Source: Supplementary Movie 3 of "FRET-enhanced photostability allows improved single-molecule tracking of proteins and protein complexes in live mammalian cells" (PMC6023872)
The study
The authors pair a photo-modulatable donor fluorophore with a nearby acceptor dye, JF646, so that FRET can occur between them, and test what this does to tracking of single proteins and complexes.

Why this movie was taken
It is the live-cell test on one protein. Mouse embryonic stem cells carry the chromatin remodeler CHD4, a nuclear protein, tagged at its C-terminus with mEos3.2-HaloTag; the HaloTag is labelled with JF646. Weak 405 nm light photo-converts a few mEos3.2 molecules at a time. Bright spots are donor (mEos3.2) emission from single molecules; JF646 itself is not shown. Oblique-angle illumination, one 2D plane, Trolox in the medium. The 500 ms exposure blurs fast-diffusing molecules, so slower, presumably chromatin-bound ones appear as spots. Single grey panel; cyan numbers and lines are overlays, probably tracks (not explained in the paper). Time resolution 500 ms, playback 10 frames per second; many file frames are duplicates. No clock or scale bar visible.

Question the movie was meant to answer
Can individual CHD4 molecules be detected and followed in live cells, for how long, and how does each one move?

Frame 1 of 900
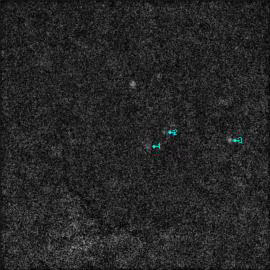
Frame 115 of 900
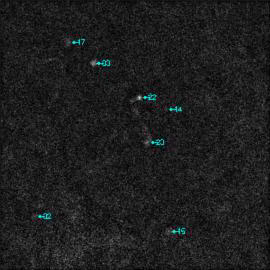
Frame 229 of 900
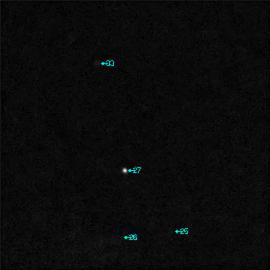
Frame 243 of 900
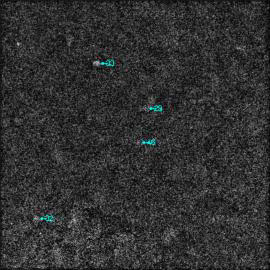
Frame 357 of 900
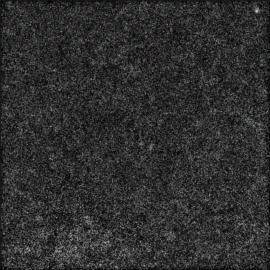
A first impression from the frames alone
CHD4 22 seems to alternate between two preferred positions, with a third move as it dims. Seen: soon after lighting up, 22 travels just over three spot widths, stays near its new position through frames 26 to 52, and returns most of the way by frame 61. It then holds the other position from about frame 103 to 154. By frame 206 it has moved roughly two spot widths back toward the earlier site. Neighbours 23, 32 and 33 stay within about a spot width, so drift of the whole cell is unlikely. Inference: a repeat visit toward an earlier position looks more like switching between two places than free wandering. Possible causes are a chromatin segment flipping between two conformations, CHD4 transferring between two nearby docking sites, or a slow loop movement. The third move comes with a fall to about a third of the earlier brightness, so it may also have a depth component. This is one molecule, and the link across missed exposures is assumed.

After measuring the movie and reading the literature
Single CHD4 molecule shuttles along one line
One CHD4 molecule in a stem-cell nucleus really does pause, dart and come partly back along a single line, but it stops at several places rather than two, and the authors already plot this same track in their Figure 3.

What could not be tested comes first. There is one CHD4 movie and one such molecule, with no locus label, no depth and no ATPase-dead control, so the cause of the motion is open.

The movement itself is real. Refitted from the pixels, track 22 runs from (139, 100) to (145, 113), about 3.9 spot widths, waits there through frame 55, comes about 65% of the way back by frame 61, settles near (138.5, 98) for frames 111-157, then moves out by 2.3 widths before it is lost. During the return, neighbours 23 and 32 do not jump, and the move survives subtraction of 23, although part of the slow drift may be shared. The first run has no tracked neighbour. Intermediate positions at unchanged brightness argue against a swap between two emitters. The late dimming is real, but the spot hardly widens, so a move in depth is not shown.

The two-position reading is not supported. Positions cluster more than in a shuffled random walk (p about 0.03), but three positions fit better than two, and changepoint analysis keeps at least seven segments. The outer site is occupied once. The inner site was not a dwell at the start, and the last move stops short of the outer site. I had thought that it reused the intermediate pause; tested, it misses by 1.5-3.3 px, well beyond error.

What stands out is a line: 98.5% of variance on one axis, against 82% for random directions (p=0.0006). This holds for 1 of 4 fitted tracks, and the frames after the return alone are weaker (p=0.04). I infer a presumably bound molecule carried by its chromatin segment, with pauses; CHD4 itself moving is not excluded.

The authors knew of it. Fig. 3d trace 1 is this molecule (r=0.98), and the Fig. 3c inset shows the line-shaped path. They describe confined diffusion 'interrupted by periods of rapid linear motion' and offer remodelling or chromatin movement as causes; Fig. 5c shows an H2B example. The nearest later work, PMC10643137, reports directed motion of bound CHD4 and similar dynamics at dCas9-labelled loci. What is left as new is small: the measured line and the rejection of two sites.

A caution on scale: Fig. 3d implies about 0.16 um per movie pixel, the Fig. 3c bar about 0.055, and the supplement gives 109 nm per camera pixel. The movie seems upsampled, so the excursion may be nearer 1 um than 2.4 um. The pixel-based conclusions do not depend on this.

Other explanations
1. Two preferred positions: about 7%. For: clustering of positions exceeds a shuffled-step null (two-component BIC gain 69 vs 7.5, p=0.035), so dwelling is probable. Against: three components fit better (BIC 559 vs 584); the strictest changepoint penalty still keeps seven segments; the outer site is occupied once; the start is not a dwell at the inner site; the last move stops short of the outer site. It does not reuse the transit pause of frames 61-69 exactly either: offsets 3.3, 1.5 and 2.1 px, z 5-7. The independent test (repeat molecules) cannot be run.
2. Swap between emitters: about 5% for the 55-61 return, higher after frame 160. Against: intermediate positions and steady brightness.
3. Cell or stage drift alone: about 3%; part of the slow movement may be shared with 23. Not excluded by neighbours for frames 7-15.
4. Ordinary random walk: about 10%. Against: axis share p=0.0006, step kurtosis 6.9. For: selection by eye weakens these p values, and no polymer (subdiffusive) null was run.
5. Late dimming from depth, FRET or partial bleaching: open; sigma does not show clear defocus.

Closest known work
PMC6023872 (opened, source): the same molecule and track, with the pauses and rapid linear motion described. Differs only in not naming two positions and not measuring the shared axis.
PMC10643137 (opened in passages, 2023, same laboratory, 3D): chromatin-bound CHD4 at 500 ms switches between slow, F1 and F2 states, F2 (7%) moving in a defined direction; dCas9 loci show the same dynamics. Same: pauses and directed runs. Differs: populations and 3D; no out-and-back movement on one line in the passages I read.
PMC4552938 (not opened): tethering forces from locus trajectories; method only.
Left as new: a number for how line-like this one published track is, and the finding that its pauses are not two sites.

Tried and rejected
First automatic fit lost the spot and gave noise; re-seeded from the label. My earlier idea that one pause position is reused on both legs was tested and fails (z 5-7); dropped. Drift tests by neighbour correlation and subtraction. Two-position tests. Other movies give too few long tracks to be controls. Only odd file frames are decoded, so duplicates could not be tested; 0.5 s per file frame comes from the Fig. 3d match. Frame 211 was left out as unreliable. Not possible here: raw data, 3D, locus label, ATPase-dead CHD4. Not run: a polymer-motion null.

